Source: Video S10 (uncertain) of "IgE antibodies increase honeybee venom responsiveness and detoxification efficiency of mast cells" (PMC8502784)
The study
The authors collect the fluid released by activated mouse or human cultured mast cells, mix it with honeybee venom, and test whether it alters the venom's effect on cells. Some fluids are first treated with protamine (a heparin antagonist) or protease inhibitors.

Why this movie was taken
It belongs to the venom toxicity tests on cultured mouse 3T3 fibroblasts, the cells filmed here. If it is Video S10, the venom was pre-treated with protamine-treated fluid from human mast cells activated with IgE/anti-IgE; the frames do not print the treatment, and venom alone or another pre-treatment is possible. Fluo-4 (green) reports calcium; To-Pro-3 (turquoise) stains nuclei of dead cells. Single field, confocal fluorescence, recording started immediately after the venom preparation was added. Printed clock 0 to 60 min, 227 frames (about 16 s apart if evenly spaced). Scale bar 50 µm.

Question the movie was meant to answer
Do the fibroblasts' calcium and viability signals change after this venom preparation is added, and if so when and in how many cells?

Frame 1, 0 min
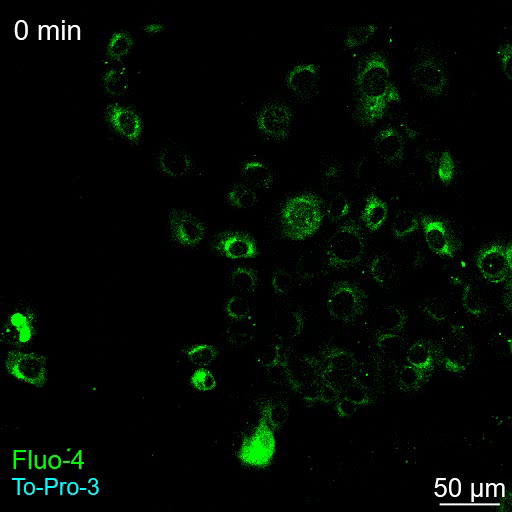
These are 3T3 fibroblasts, adherent cells that hold cytosolic calcium near 100 nM against roughly millimolar calcium outside, using pumps in the plasma membrane and endoplasmic reticulum. That gradient depends on an intact membrane, which honeybee venom attacks: its main peptide, melittin, inserts into lipid bilayers and forms pores, and its phospholipase A2 cleaves phospholipids and enhances melittin's lytic effect (PMC7221120). A leak should first raise Fluo-4 as calcium enters; a larger breach would admit To-Pro-3, which healthy membranes exclude, to bind nuclear DNA. Fluo-4 could later fall if the dye escapes. Activated mast cells release proteases and heparin, a polyanion that binds melittin, though in one study it drove the peptide into toxic oligomers (PMC4372375). The order of the paper's eleven videos suggests this is the first fibroblast film of the human set, probably venom without mast-cell fluid, rather than the protamine condition; the frames cannot settle it.

At the start, most fibroblasts are alive and near resting calcium. Fluo-4 is dim and forms rings or crescents around darker nuclei, probably because some dye sits in perinuclear organelles and the cytoplasm is thickest there. No nucleus shows To-Pro-3, so membranes still exclude it. A few cells are much brighter, including one at the lower edge of the colony and a compact pair of bodies near the isolated cell; they may be stressed, already responding or simply dye-rich, which one frame cannot separate.

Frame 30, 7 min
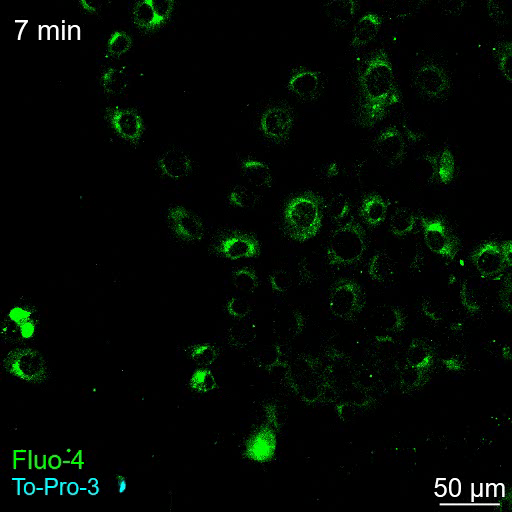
The fibroblasts are holding their calcium gradient through the first 7 minutes. Nearly all keep the dim perinuclear Fluo-4 pattern with dark nuclei, and no wave or shared rise passes through the colony. Pore-forming doses of melittin typically raise calcium within seconds to minutes, so little active toxin is probably reaching these membranes, or damage is still within what pumps and membrane repair can offset. The cells at the top edge are not new responders: that strip was blank in the opening frame.

One To-Pro-3-positive body appears by 3 minutes and persists below the colony. It is smaller than the fibroblast nuclei and lies where no Fluo-4-loaded cell was visible, so it is probably a dead cell or fragment that settled there rather than a fibroblast seen dying.

The bright cell at the lower edge gradually becomes more compact while still excluding To-Pro-3. It was bright from the start, so its retraction may reflect earlier stress; the bright pair also persists.

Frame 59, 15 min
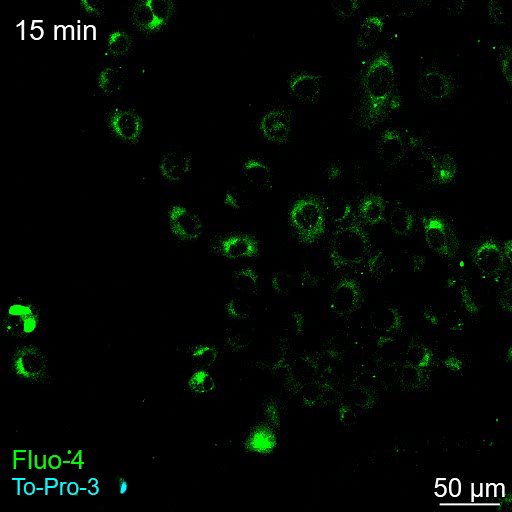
The fibroblasts still hold low cytosolic calcium and closed membranes at 15 minutes. They keep their dim perinuclear Fluo-4 and dark nuclei, no shared rise crosses the colony, and To-Pro-3 still marks only the small body lying apart from it. Either too little active venom has bound these membranes so far, or damage is accumulating below the level that pumps and repair can offset; a quiet signal cannot tell protection from delay. Fluo-4 fades slightly in many cells; with no To-Pro-3 entry, bleaching, dye export or slight focus drift is likelier than leakage through damaged membranes. A companion fibroblast recording with the same frame timing fades at least as much without any death, which supports that.

Individual cells still move. Fibroblasts at the colony's lower margin shift their outlines modestly, consistent with ordinary motility. A compact cell on the right, evenly bright at 7 minutes, dims to a small bright spot, probably through a shape change or calcium recovery. The bright pair now flanks a dark, nucleus-like area, so it may be one cell with two dye-rich regions rather than two bodies.

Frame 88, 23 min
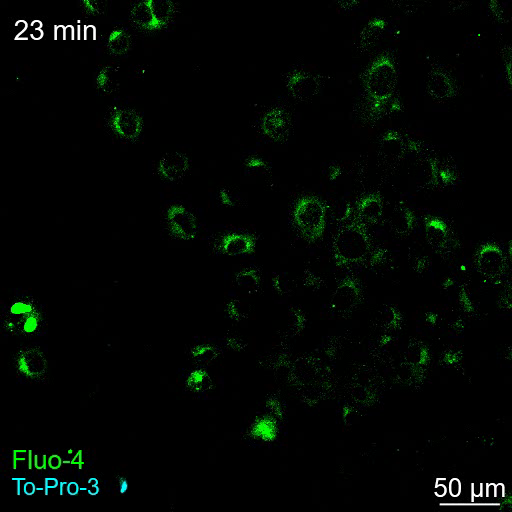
The fibroblasts still keep calcium low and exclude To-Pro-3 at 23 minutes. No calcium wave or shared rise crosses the colony, and the only To-Pro-3 signal remains the small body apart from it. A second stretch without a response strengthens the case that little lytic melittin is active here, though slow phospholipase damage or a late response is not excluded.

Fluo-4 keeps fading gradually, especially in the thin, crowded cells of the lower colony, while the perinuclear pattern persists. Bleaching or dye export by organic anion transporters fits this better than sudden lysis; falling calcium cannot be ruled out from one dye.

The bright cell at the lower edge shifts by roughly 10 µm toward its neighbour in the colony, more than the cells around it, and its outline becomes less round. This weakens the earlier stress reading: it may be a living cell that is dye-rich or high in calcium and pulling itself inward by actomyosin contraction.

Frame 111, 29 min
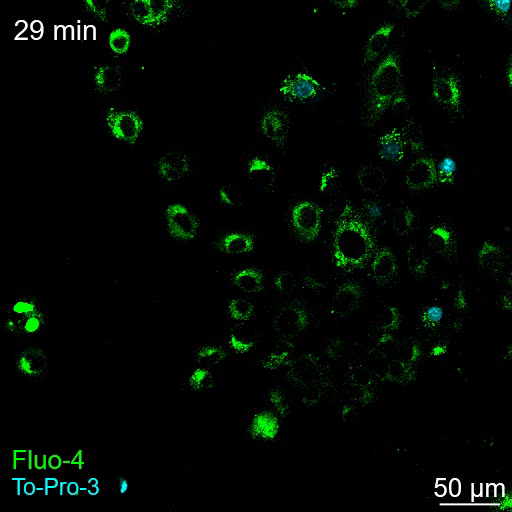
The fibroblasts' calcium barrier gives way across the colony, and their membranes then start to fail one cell at a time. A few cells raise Fluo-4 at about 26 minutes. At about 27 minutes many more, spread over the field, brighten modestly within roughly half a minute to a minute, leaving about half of Fluo-4-bearing sites above their earlier level. The cells do not shift and some, such as the isolated one, stay unchanged, so this is unlikely to be a focus jump. Near-synchrony without a travelling front points to shared exposure. By 29 minutes about six nuclei in the colony and at its upper edge carry To-Pro-3, so the quiet period was delay, not lasting protection.

One upper cell shows the order: its perinuclear Fluo-4 rises over 1 to 2 minutes and turns granular, then To-Pro-3 enters its nucleus. This fits calcium entering through small lesions before a wider breach. The granules are probably organelles, such as mitochondria, loaded with calcium or retaining dye. A mid-colony cell instead loses its Fluo-4 ring as its nucleus stains faintly, consistent with dye escaping.

Most nuclei remain unstained. The large central cell rises in two steps, modestly at 27 minutes and sharply at 29, so a first leak need not mean prompt lysis. In other lytic deaths, sustained calcium entry precedes rupture while ESCRT-III repair delays it (PMC8167089). Slow melittin accumulation or phospholipase damage could explain the lag. Light alone is unlikely: a companion recording with the same frame timing showed no deaths in an hour.

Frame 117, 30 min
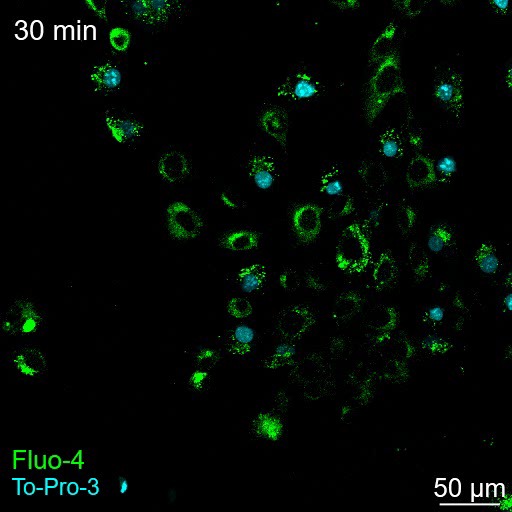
The fibroblasts are now losing their membrane barrier in quick succession: To-Pro-3-positive nuclei rise from about six to roughly 18 in about a minute and a half. Failing cells include well-separated ones at the upper left as well as crowded colony members, often beside neighbours with intact rings and dark nuclei. That favours shared exposure and similar damage thresholds over a signal passed between touching cells, though released lytic products could add to it.

Several cells repeat the earlier order. At the colony's left edge, smooth perinuclear Fluo-4 breaks into granules, then To-Pro-3 enters within about 15 to 30 seconds and the nucleus brightens as more dye binds DNA. Soluble Fluo-4 probably escapes, leaving granules in swollen or fragmented organelles. The large central cell is granular and its nuclear space has narrowed, yet it still excludes To-Pro-3.

In the bright pair, one body vanishes abruptly, leaving a diffuse haze without To-Pro-3; perhaps a dye-filled compartment or bleb ruptured.

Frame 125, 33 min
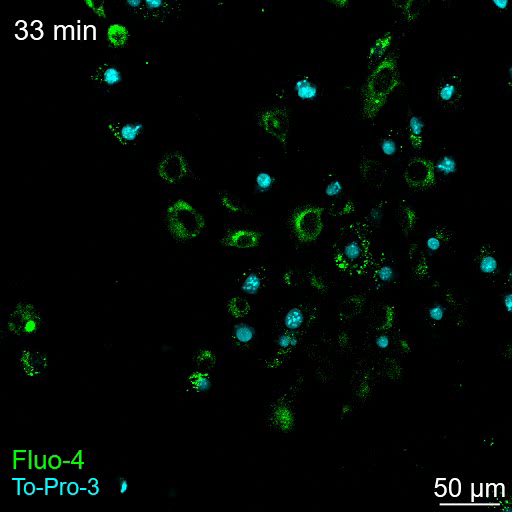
Fibroblasts keep dying, but more slowly: about six more nuclei take up To-Pro-3 in roughly 2 minutes, compared with about a dozen in the previous minute and a half. The most sensitive cells have probably already crossed their threshold. The large central cell, granular but sealed at 30 minutes, admits the dye by about 31, which supports the order of organelle change first and wide breach second. Its nucleus, and one in the lower colony, then brighten over 1 to 2 minutes, so To-Pro-3 enters gradually rather than in one burst.

Cells already breached now lose most of their granular Fluo-4 too, suggesting that organelle membranes fail or their calcium and dye drain away. Several of their nuclei become smaller and brighter, consistent with chromatin condensing after membrane failure. Bright spots inside some are probably chromocentres, the dense heterochromatin typical of mouse nuclei.

A cluster left of centre keeps smooth perinuclear Fluo-4 and unstained nuclei, even near dead cells. The lower-edge cell dims, becomes speckled and shrinks yet still excludes To-Pro-3, so it is probably deteriorating too.

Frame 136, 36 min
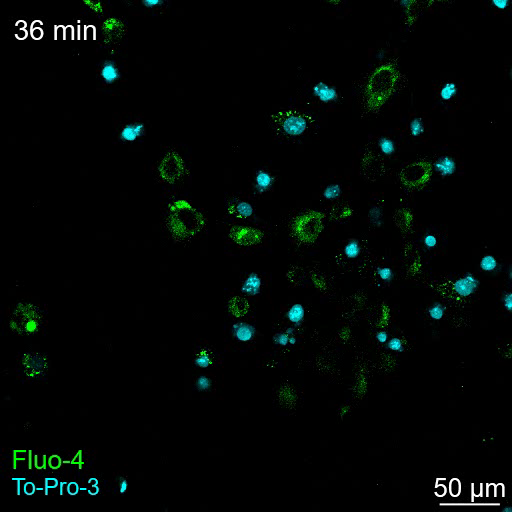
Membrane failure continues cell by cell at roughly the recent pace, with about five more nuclei admitting To-Pro-3 in under 3 minutes. A cell at the colony's right margin, too dim to see at 33 minutes, suddenly shows bright granular Fluo-4 and stains its nucleus within about half a minute. Dye already inside probably lit up as calcium entered, though rounding into the focal plane could contribute. An upper cell is slower: its Fluo-4 turns granular for about a minute before To-Pro-3 enters, faintly then strongly.

The cluster left of centre no longer escapes: one member is now To-Pro-3-positive, and Fluo-4 fills its neighbour's previously dark nuclear area, perhaps an early calcium rise.

The large central cell loses most of its remaining granules. One dead upper cell drifts about 15 µm, consistent with lost adhesion. The lower-edge cell shifts similarly and dims without To-Pro-3, so its earlier "migration" may partly be detachment or retraction.

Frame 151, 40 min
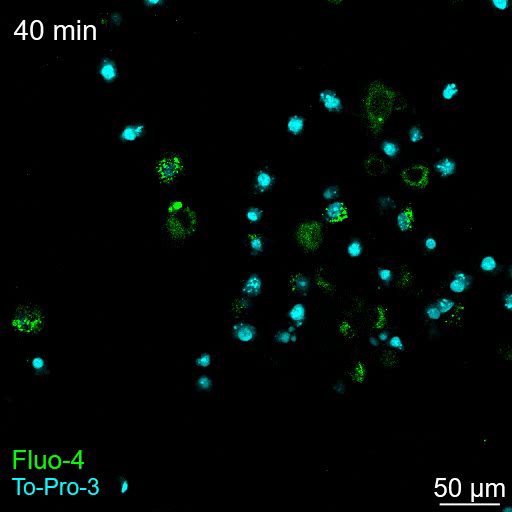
The fibroblasts keep losing their membrane barrier one by one: about eight more nuclei admit To-Pro-3 in roughly 4 minutes, at a pace similar to before. The neighbour whose nuclear area had filled with Fluo-4 becomes granular and admits To-Pro-3 by about 37 minutes, which supports reading that filling as an early calcium rise. Two dim mid-colony cells flare into bright granules as their nuclei stain, near 39 minutes. A well-separated cell turns granular about 2 minutes before faint staining, so the lag varies, perhaps with lesion size or repair capacity.

The bright pair proves to belong to one cell: between 38 and 39 minutes its whole body flares with Fluo-4 and breaks into clumps, and a single nucleus between them takes up To-Pro-3. The lower-edge cell brightens briefly at about 37 minutes and is almost gone a minute later without staining; it may have detached or left the focal plane, so it cannot be counted as a seen breach.

A few cells still exclude To-Pro-3 and keep Fluo-4 rings. One central cell has lost its dark nuclear area without becoming brighter or granular; calcium entry or rounding could explain this, and it may fail next.

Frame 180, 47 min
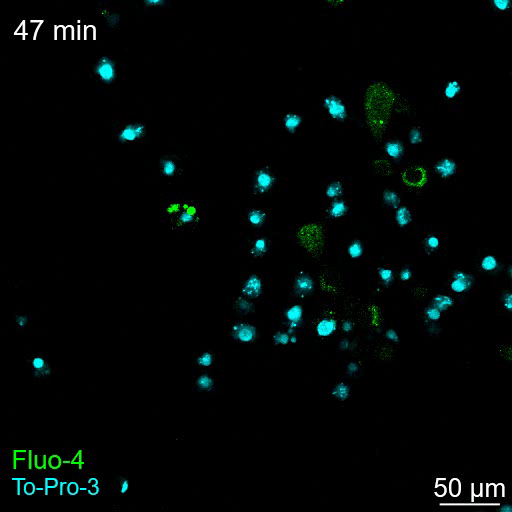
The fibroblasts' membrane failure is slowing, probably because few intact cells remain: about six more nuclei admit To-Pro-3 in over 7 minutes, against about eight in the previous 4. The isolated left cell carrying bright Fluo-4 bodies fails stepwise. Its bodies multiply and brighten around the nucleus from about 42 minutes, To-Pro-3 enters by 45, and diffuse Fluo-4 then disappears while a few round globules stay bright. These are probably sealed, dye-rich vesicles or swollen organelles that outlast the plasma membrane.

A lower-colony cell with almost no visible Fluo-4 shows a large stained nucleus by 45 minutes, which then shrinks and brightens. Cells breached earlier shed their granules within 1 to 3 minutes.

The central cell I expected to fail next still excludes To-Pro-3, with evenly spread Fluo-4, so losing the dark nuclear area does not predict prompt lysis. The large upper cell now fills similarly, perhaps through modest calcium entry or a shape change. One neighbour keeps its intact ring.

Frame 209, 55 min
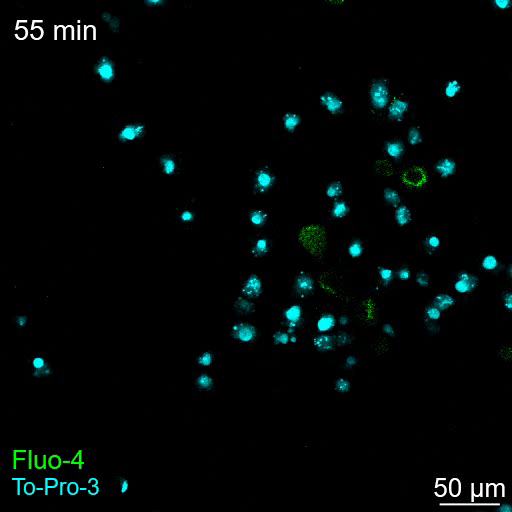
Membrane failure is now slow but continues among the remaining fibroblasts: about four more nuclei admit To-Pro-3 in 8 minutes. The large upper cell, which had just filled with Fluo-4, pulls in its tapered end by 50 minutes. By 51 its Fluo-4 is sparse and granular as To-Pro-3 enters, and its nucleus brightens through 55. Calcium-driven actomyosin contraction or lost adhesion could explain the retraction. Its dim neighbour turns granular at about the same time and stains by 54, so nearby cells can fail close together, though shared damage is enough to explain it.

A nucleus in the lower colony stains by 52 minutes where almost no Fluo-4 was visible, so dim cells can die without a detectable calcium rise.

The isolated left cell loses nearly all its globules by 49 minutes, so they outlast its plasma membrane only briefly.

The evenly filled central cell, the ring-bearing cell and a few dim ones still exclude To-Pro-3, perhaps through better repair or less bound toxin.

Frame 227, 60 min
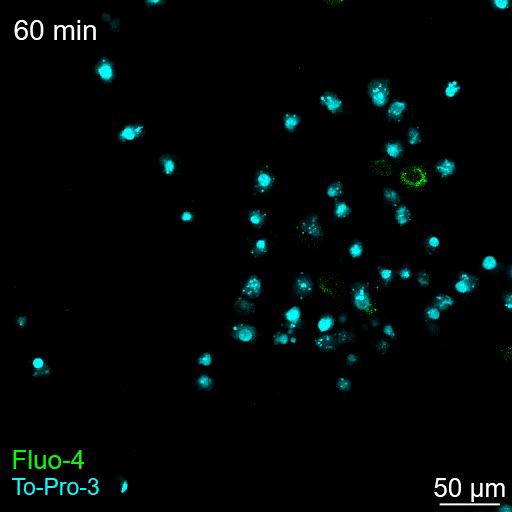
The last fibroblasts are still failing one by one, with about three more nuclei admitting To-Pro-3 in 5 minutes. The evenly filled central cell, which had excluded the dye since about 40 minutes, rounds slightly by 57, loses most of its Fluo-4 by 58 and stains faintly by 59. Its even filling was therefore a prolonged pre-lytic state, and its apparent resistance was only delay. Fluo-4 probably escapes through the new breach before enough To-Pro-3 has bound DNA to be seen.

A lower-colony cell follows the calcium-first order: its perinuclear Fluo-4 brightens and turns granular by 56 minutes, the adjacent nucleus stains by 57, and the granules then drain over 3 minutes. A dim cell below it goes granular and stains weakly by 59.

The ring-bearing cell, whose Fluo-4 roughly doubled at 27 minutes, its dim neighbour and a few other faint cells still exclude To-Pro-3. Thus this preparation left calcium nearly undisturbed for about 26 minutes, then breached most fibroblasts within the hour. A companion fibroblast recording with the same frame timing ended the hour with no stained nucleus, so dye and illumination alone probably do not explain these deaths. Treatments are not printed, so which venom preparation caused them remains an inference.

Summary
Fibroblasts survive by keeping cytosolic calcium low behind a sealed plasma membrane. In other work, melittin makes pores in that membrane and phospholipase A2 enhances its lytic effect (PMC7221120). Here most cells kept dim perinuclear Fluo-4 and excluded To-Pro-3 through 23 minutes, apart from one small stained body outside the colony, probably debris.

From about 26 minutes a few cells raised Fluo-4, and at 27 minutes many more across the field brightened modestly within about a minute. Scattered cells then turned granular, and To-Pro-3 usually followed within seconds to minutes. This fits shared exposure: calcium enters through small lesions in many cells, then each cell breaches at its own damage threshold. Stained nuclei rose from about six at 29 minutes to 18 at 30, roughly 40 by 40, and 50 by 60. Breached cells lost their remaining Fluo-4, while many of their nuclei shrank and brightened. No wave crossed the colony, and the time of staining did not depend on position. Failures slowed after 40 minutes as intact cells became scarce.

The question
Yes, both signals change. The 0 and 23 minute frames show a long quiet period; calcium signals change from about 26 to 27 minutes, To-Pro-3 enters from about 28 to 29, and the 33, 40 and 60 minute frames show progressive death. By 60 minutes about 50 nuclei are stained, and only a few Fluo-4-bearing cells still exclude the dye.

The movie answers timing and viability clearly, but calcium only partly: some dim cells stained without a visible Fluo-4 rise, and Fluo-4 also falls through bleaching or leakage. Counts are approximate because the bright lower-edge cell disappeared by 40 minutes without staining, perhaps by detaching. Of two companion recordings with the same frame timing, one showed fading Fluo-4 but no stained nucleus in an hour, and the other had many stained nuclei from the start. Dye and light alone therefore probably did not kill these cells. Video order suggests this film is venom alone, the surviving one venom with human mast-cell fluid and the early-dying one the protamine test, which would fit mast-cell protection that protamine removes; with no printed treatments, this is an inference.

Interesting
1. After about 26 quiet minutes, many cells raised calcium within about a minute, and a dozen then lost their barrier in about a minute and a half. Damage may build silently to a shared threshold, or venom may reach the cells slowly. The lag is clear but its cause is uncertain. Test purified melittin and phospholipase A2 separately, matched mast-cell fluids, gentle mixing, and illumination without venom.

2. Fluo-4 often became granular 15 seconds to 2 minutes before To-Pro-3 entry, so organelles may load calcium, swell or fragment before the wide breach. I am fairly sure of the order in several cells, but not of the organelle. Test with mitochondrial and ER markers, a calcium-insensitive dye and calcium-free medium.

3. A calcium rise did not fix the time of death. The large central cell rose at 27 minutes and breached by 31; another central cell stayed evenly filled with Fluo-4 from 40 to about 58 minutes before failing; a ring-bearing cell roughly doubled its Fluo-4 at 27 minutes yet survived to 60. Repair capacity or toxin binding may differ, but this is a guess; ESCRT-III repair delays rupture in another lytic death (PMC8167089). Test with labelled melittin, ESCRT-III reporters or repair inhibition, and longer recording.

